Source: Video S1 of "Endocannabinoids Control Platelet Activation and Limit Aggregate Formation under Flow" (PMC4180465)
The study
The authors test whether the endocannabinoid anandamide, and Cannabis sativa consumption by volunteers, affect the function of human platelets, using assays in suspension and under flow.

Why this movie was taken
It is the control for a comparison with blood from self-reported Cannabis sativa consumers (Video S2). Citrated whole blood from a control donor (no Cannabis sativa or other drug substances for at least 10 days, by self-report) is perfused over a glass coverslip coated with type I collagen, at an arterial shear rate of 1600 per second for 5 min, with PPACK and pentasaccharide present. Single panel, differential interference contrast, 40x lens; the methods describe no fluorescent label, so grey levels are optical contrast only. The methods give recording at 1 frame per second; the movie plays at 10 frames per second and has 260 frames. No clock is printed, and the delay between the start of perfusion and the first frame is not stated. Scale bar 10 µm.

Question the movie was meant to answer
How do platelets from a control donor behave on a collagen surface under arterial flow over several minutes?

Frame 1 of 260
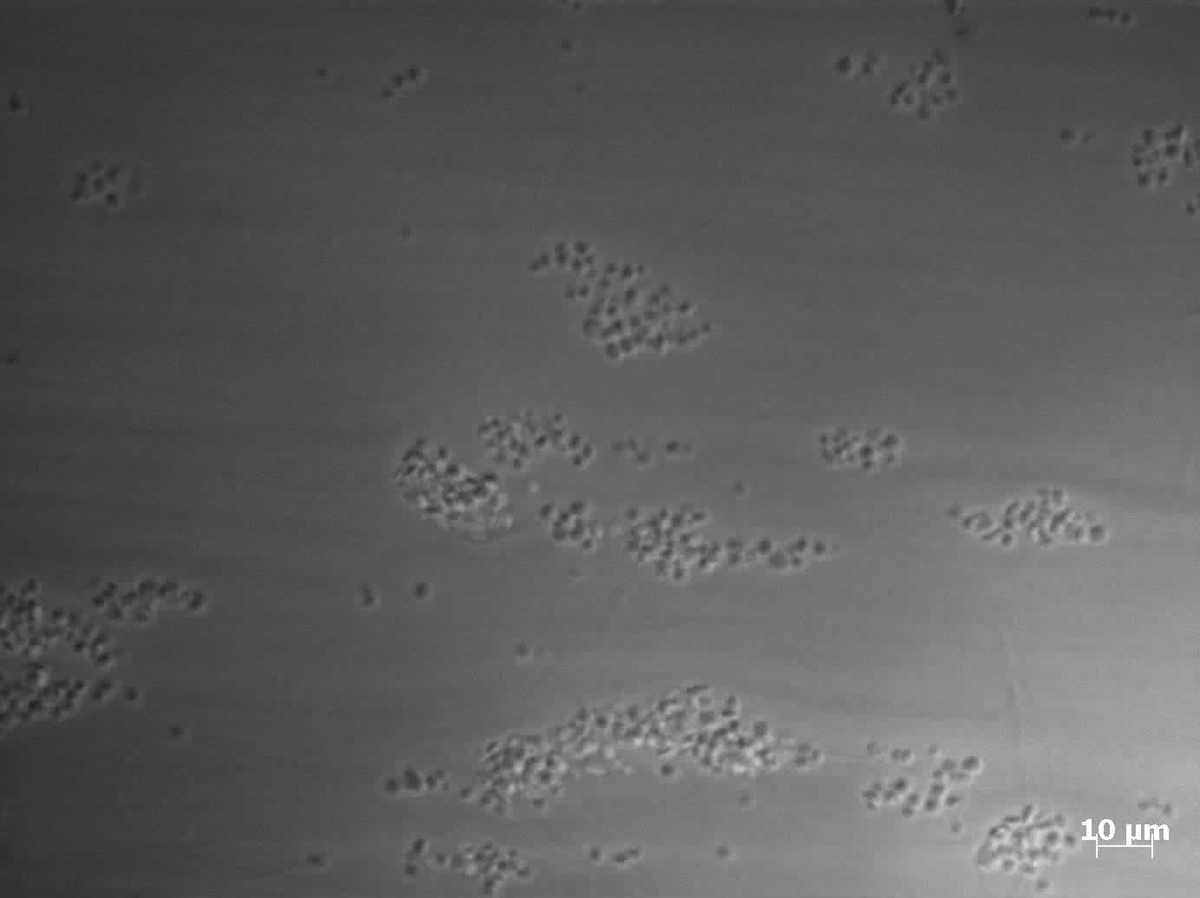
Platelets have already caught on the collagen and recruited others, so the recording opens after adhesion has begun. Bodies about 2-3 µm across, the size of platelets, sit singly or in clusters of a few to many dozens. In the larger clusters they overlap and blur out of focus, which suggests stacking into more than one layer. Much of the collagen carries no visible platelets. Several clusters are drawn out along one axis, parallel to the faint streaks of blood too fast to resolve, so this is probably the flow axis.

From other work, at arterial shear plasma von Willebrand factor binds collagen and tethers platelets through GPIb, slowing them enough for GPVI and integrin α2β1 to engage collagen. GPVI signalling then activates αIIbβ3, which bridges platelets through fibrinogen and von Willebrand factor, while released ADP and thromboxane A2 recruit passing cells. PPACK blocks thrombin and pentasaccharide, through antithrombin, blocks factor Xa, so growth here should depend little on thrombin or fibrin.

The experiment asks whether these control-donor aggregates grow, hold or shed platelets over several minutes, as the baseline for consumers' blood. One frame cannot tell firm attachment from transient tethering, or show activation directly.

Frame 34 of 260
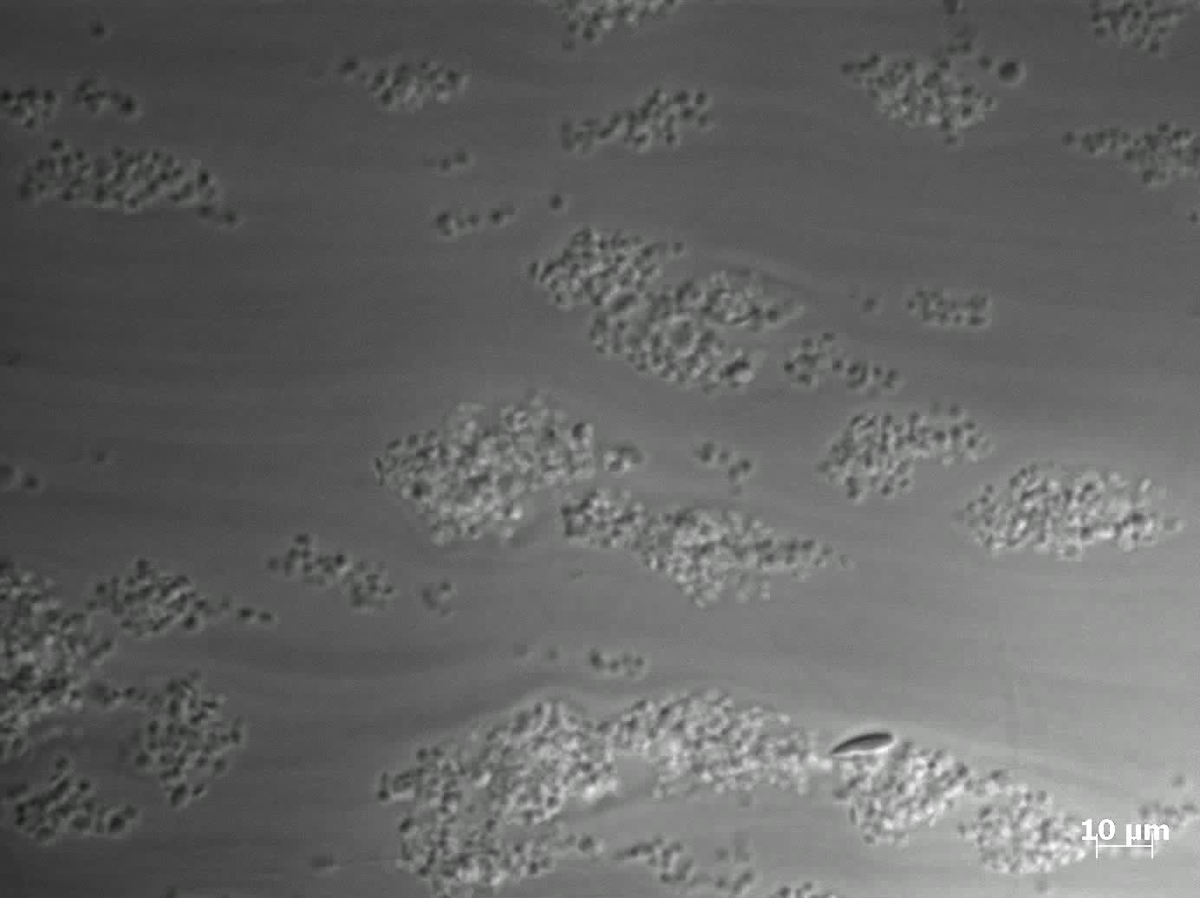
Platelet recruitment now clearly outpaces loss: over about 33 s, if the recording is 1 frame per second, nearly every aggregate has gained cells and none has visibly broken away. Platelets keep joining existing clusters, and neighbours have fused, as with the two at the centre that became one mass within the first 17 frames. Platelets have also founded new clusters on bare collagen, so the surface still captures cells.

The larger aggregates are thickening as well as spreading, since their upper cells overlap and blur, and blood streaks bend around them. Several keep one end nearly fixed while lengthening at the other, possibly because platelets settle in the slower flow behind the mass.

This persistence supports firm adhesion for most cells. Layering implies platelet–platelet bonds, probably through activated αIIbβ3 sustained by ADP and thromboxane, with thrombin blocked. The dark, stretched body about 10 µm long in a gap between aggregates is probably a briefly caught red cell, deformed by flow.

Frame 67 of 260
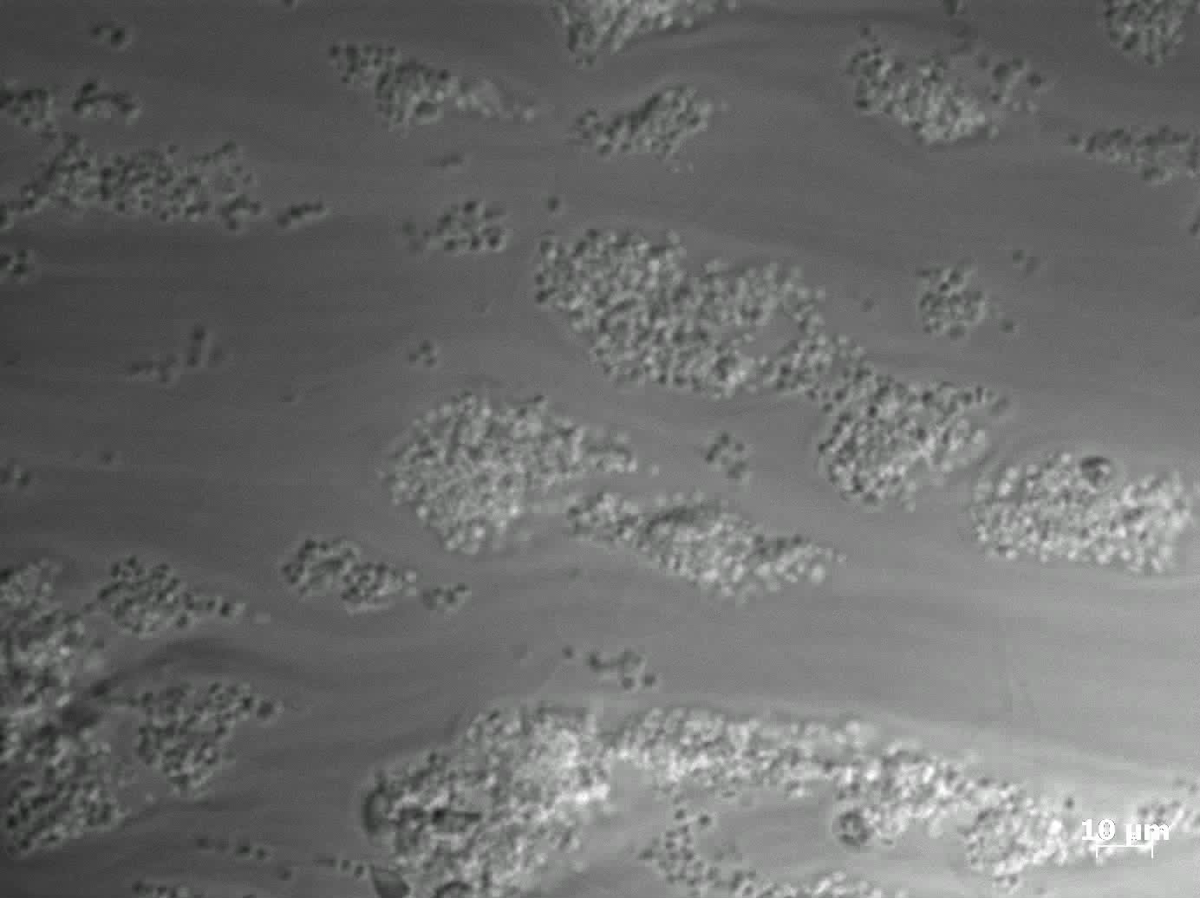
Platelets still join faster than they leave, but the growth now links aggregates as much as it enlarges them. A small cluster between two large masses gained cells until it bridged them into one chain by about frame 61. Other aggregates lengthened downstream, and platelets founded small new groups on bare collagen. The central-left aggregate and its downstream neighbour barely widened while their upper cells became more crowded and blurred, suggesting upward growth, although focus shifted briefly around frame 51.

No large fragment breaks away, so platelet–platelet bonds are probably resisting the drag. One short row of platelets became a rounder and larger patch, which new arrivals explain without contraction.

The stretched body was gone by frame 35, after only about two frames in place, so it was caught very briefly. Other cells about 6–7 µm across now appear against aggregates, one pressed into a crescent on an upstream face around frame 61. They are probably red cells or leukocytes obstructed by the thrombi; without labels, neither their identity nor specific adhesion is established.

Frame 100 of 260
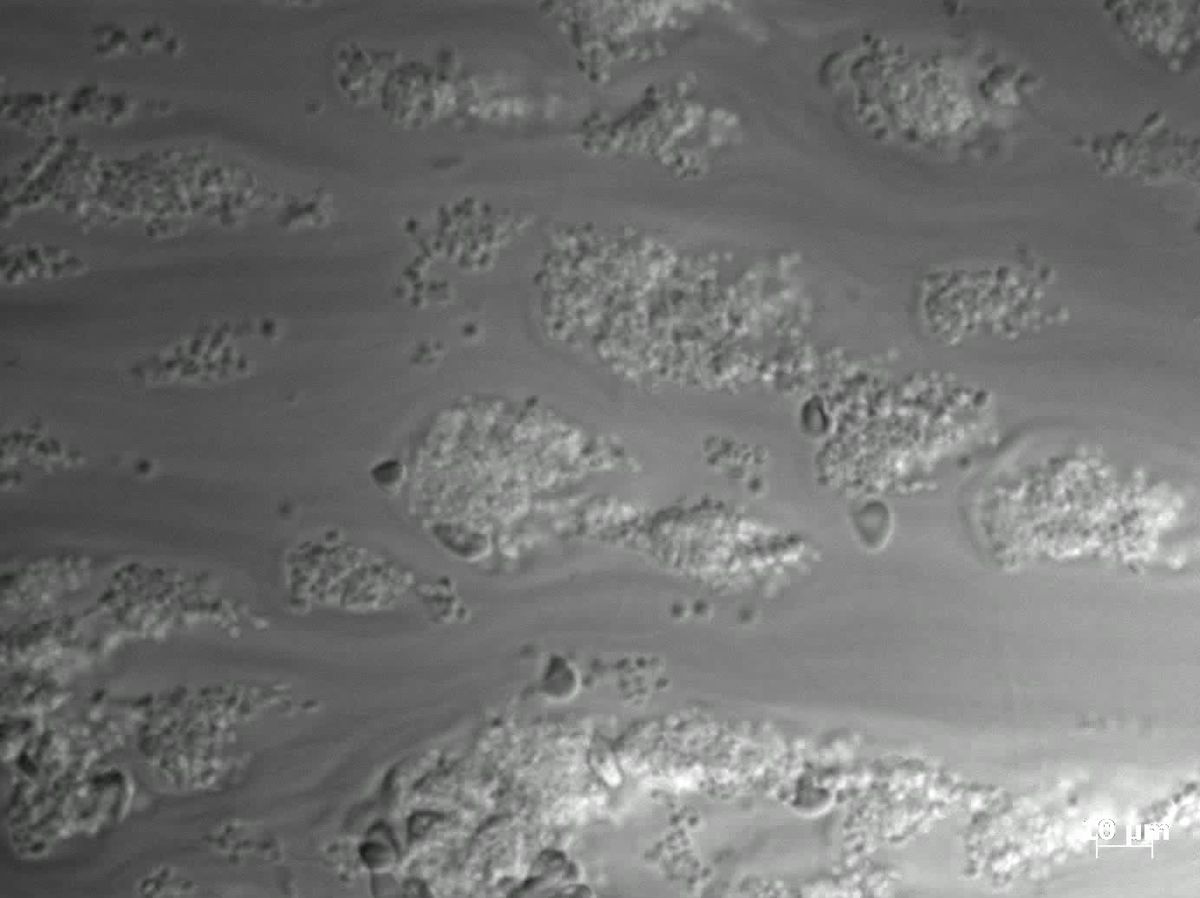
Larger cells now lodge among the platelets, some for many seconds. One teardrop-shaped cell beside the downstream end of the central chain arrives at frame 80 and stays through frame 100, its tip pointing upstream from the start, as a cell held at one point under drag would be. Others hold on the collagen just ahead of aggregates or along their flanks. Four or five pressed against one upstream face at frame 89 were down to two a frame later, and all were gone by frame 95, so capture ranges from under a second or two to sustained. Their smooth, pliable bodies favour red cells over leukocytes. They may be trapped where thrombi slow or deflect the blood; in other work red cells also interact with activated platelets, for example through FasL and its receptor (PMC8384252), but no ligand is visible here.

Platelets meanwhile keep enlarging the small clusters, notably a sparse row that became a compact group, and now bridge two central aggregates. One of these has drawn in its upstream edge slightly while its cells look more densely packed. Actomyosin contraction through αIIbβ3 could do this, as could loss of edge platelets or a focus shift. No large aggregate detaches.

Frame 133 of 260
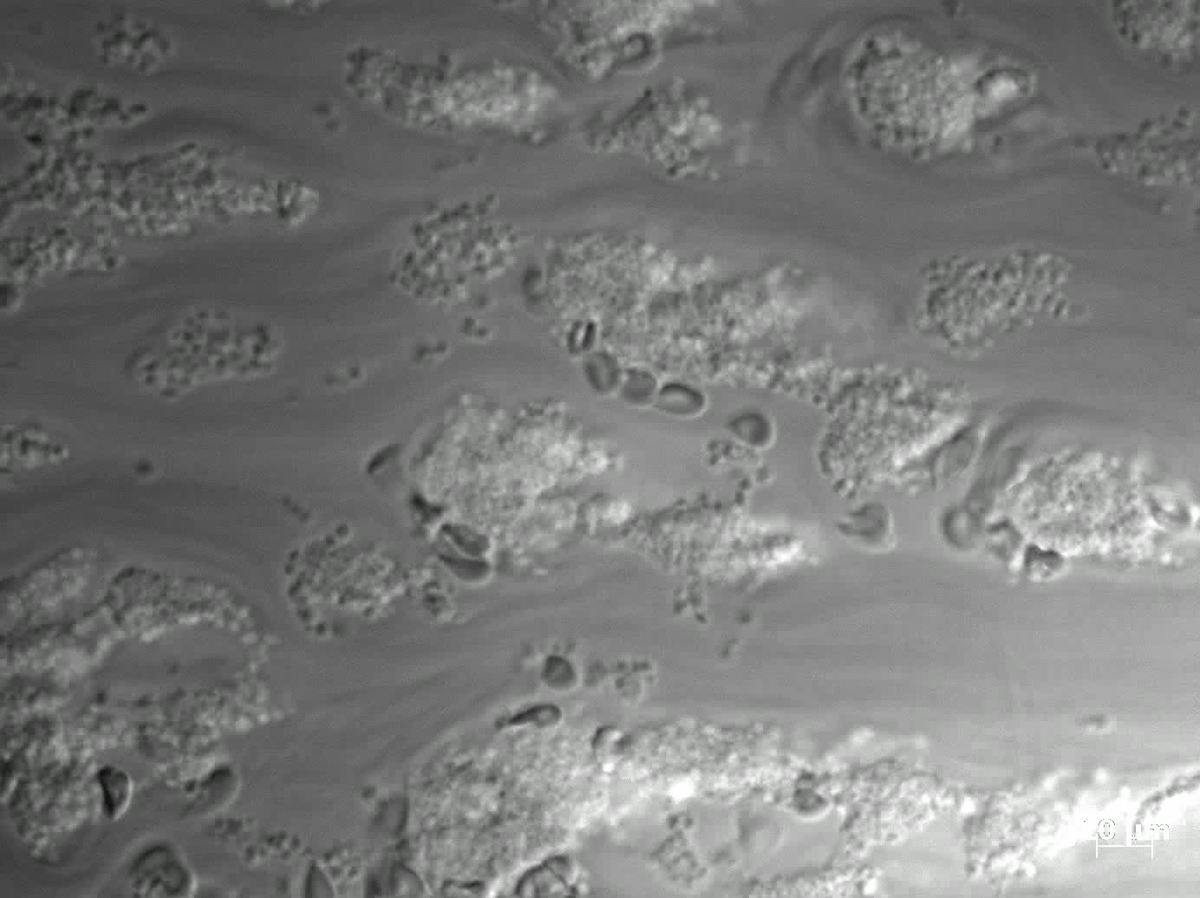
Larger cells, most likely red cells, are now collecting around the thrombi faster than they wash away. Several form a row along the flank of the upper central aggregate, building from about frame 117, and others crowd the upstream face of its downstream neighbour. Some still slip free: a crescent pressed on one upstream face around frames 111-122 is gone by 124. The teardrop cell has held for about 53 frames with its tip still pointing upstream, and at frame 133 a second cell lodges against it. The fixed tip favours point attachment over simple obstruction, though the ligand is unknown.

Platelets continue to fill in small clusters. At the lower left they have closed the downstream ends of two arms around an open gap. The rounded aggregate at the upper right has a smoother outline because platelets filled the notches in its rim: its footprint grew by roughly a quarter since frame 100, so recruitment rather than contraction explains the change. No large aggregate has detached, so the platelet bonds still hold.

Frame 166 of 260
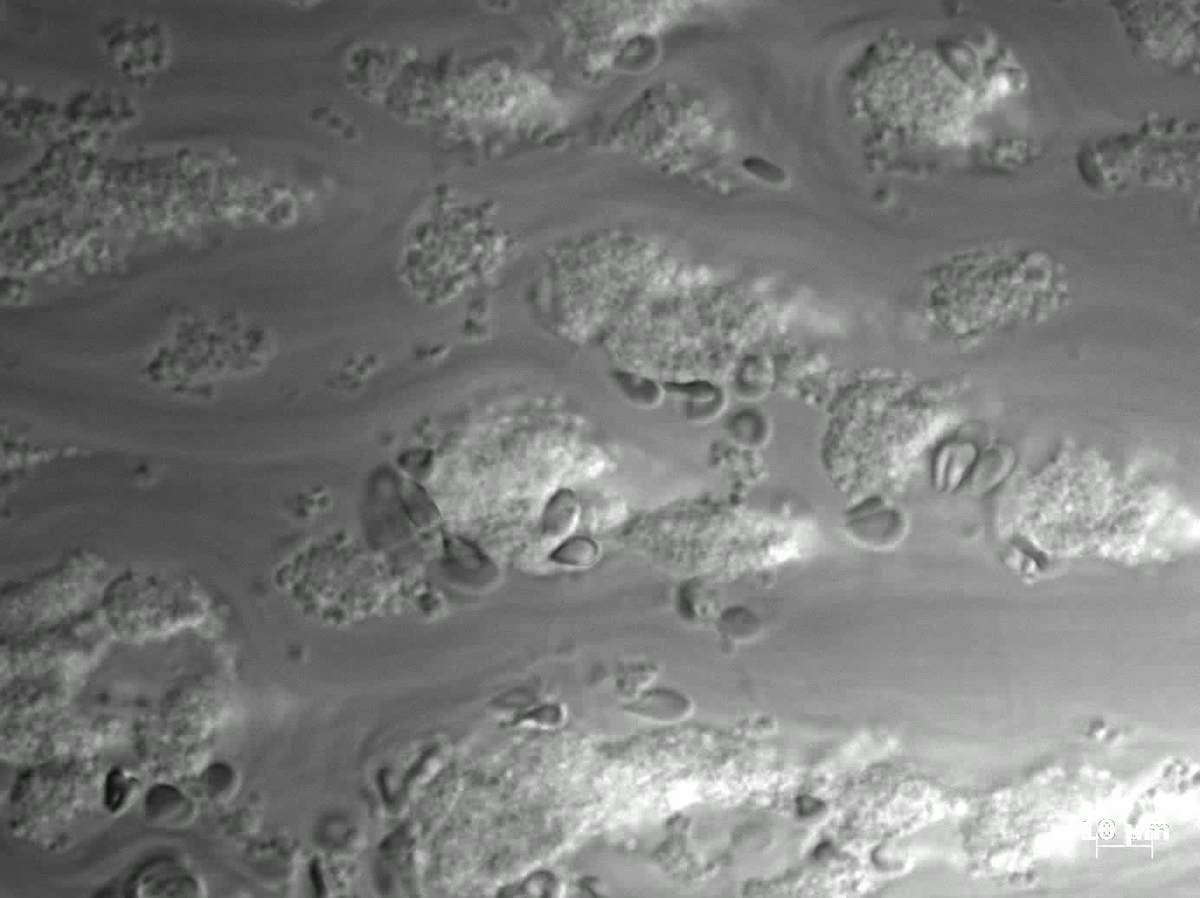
Platelet aggregates now hold their footprints instead of spreading. Two isolated clusters upstream of the central masses keep nearly the same area between frames 133 and 166, although one becomes rounder by shortening along the flow while broadening across it. Rearrangement or contraction could both do this. At the lower left, the downstream edge of the ring withdraws by about 10 µm and its tip blurs, so the strand may have contracted, lost cells or lifted off the surface. Above the ring, neighbouring strands have merged into one broad mass. No large aggregate breaks away, and nothing here reports actomyosin pulling directly.

Red cells, as these larger cells most likely are, exchange constantly around this firmer platelet scaffold. They pile up on the upstream face of the central-left aggregate, peaking around frames 149-155, while the upper chain's row of four disperses and is partly replaced. One cell held that chain's opposite flank from about frame 138 to 162, then was gone by 163. Others remain, including two tapered cells on a downstream shoulder and, since frame 80, the teardrop cell, now paired with a neighbour. Their persistence suggests that some are tethered, while others are merely obstructed.

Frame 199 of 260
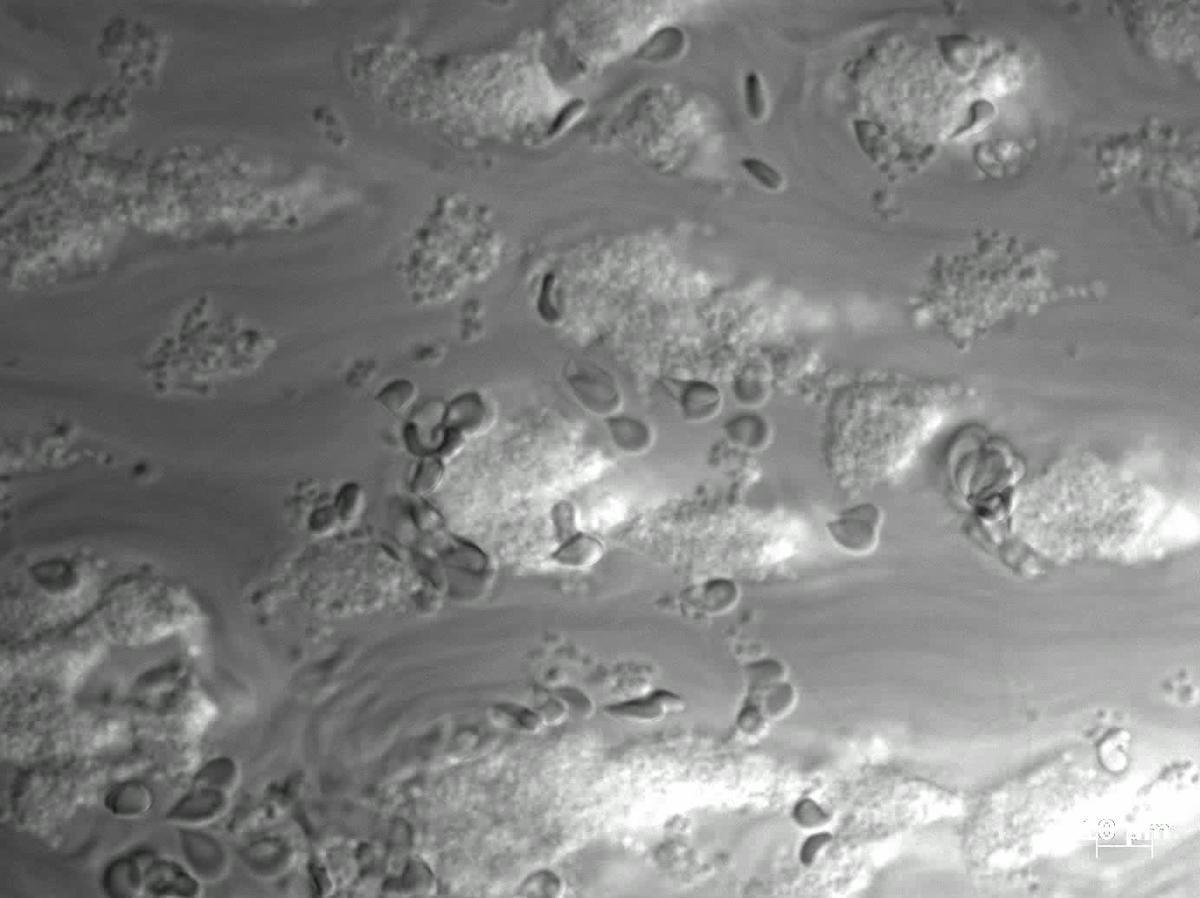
Red cells, as the larger cells most likely are, now accumulate around the thrombi in multicell piles. They crowd the upstream face of the central-left aggregate, most densely around frames 183-193, and pack the gap between the two central-right masses. Their numbers fluctuate as cells rearrange or leave, suggesting much of the pile is obstruction. The teardrop cell lost its neighbour at frame 171, kept its own shape and place alone, and gained another at 190, while the pair on the downstream shoulder remains. A fixed cell with passing partners supports real tethering. Blood streaks curve strongly ahead of the large lower thrombus, so the thrombi are redirecting flow, probably creating slower pockets.

Platelets still recruit: they found a loose group above the lower thrombus by frame 177 and link two upper-left clusters. The aggregate on the right gains a string of single platelets on its downstream side, one at frame 174 and three by 178, so these are new arrivals in its lee rather than loosened cells. A blurred strand also lengthens downstream from the upper central thrombus toward this aggregate, probably platelets extending above the focal plane. No large aggregate detaches.

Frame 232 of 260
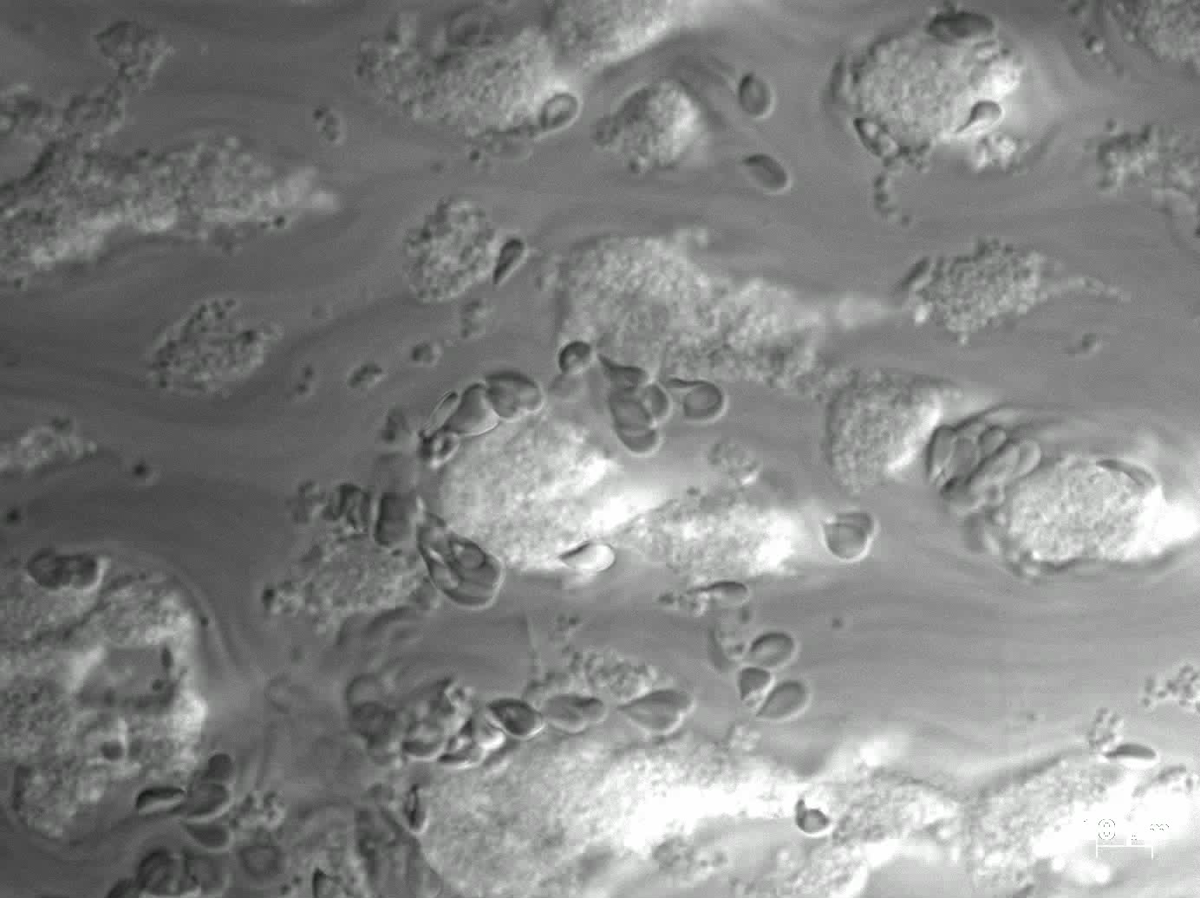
Platelet thrombi now hold their overall shape while red cells, as the larger cells most likely are, build up against them. A row along the upper flank of the large lower thrombus lengthens by frame 210, thins around 215, then becomes a dense pile at its upstream end by 232. The collar around the central-left aggregate also thins and refills. This turnover favours obstruction, with stopped cells probably catching others.

Some red cells resist the flow longer. The teardrop cell's site has stayed occupied since frame 80, with the same overlapping pair there since 190. Two cells in the lee of the upper clusters, especially the one nearer them, alternate between thin and broad profiles without leaving, as discs held at one point and swinging in the flow would. Long holding is not permanent: one of the two shoulder cells narrows and is gone by frame 208.

Platelets in the loose group above the lower thrombus pack into a denser cluster, by recruitment, contraction or both. The right aggregate smooths its outline at an unchanged footprint and keeps its tail, so it is not breaking up. The blurred strand from the upper central thrombus now nearly reaches it. No large aggregate detaches.

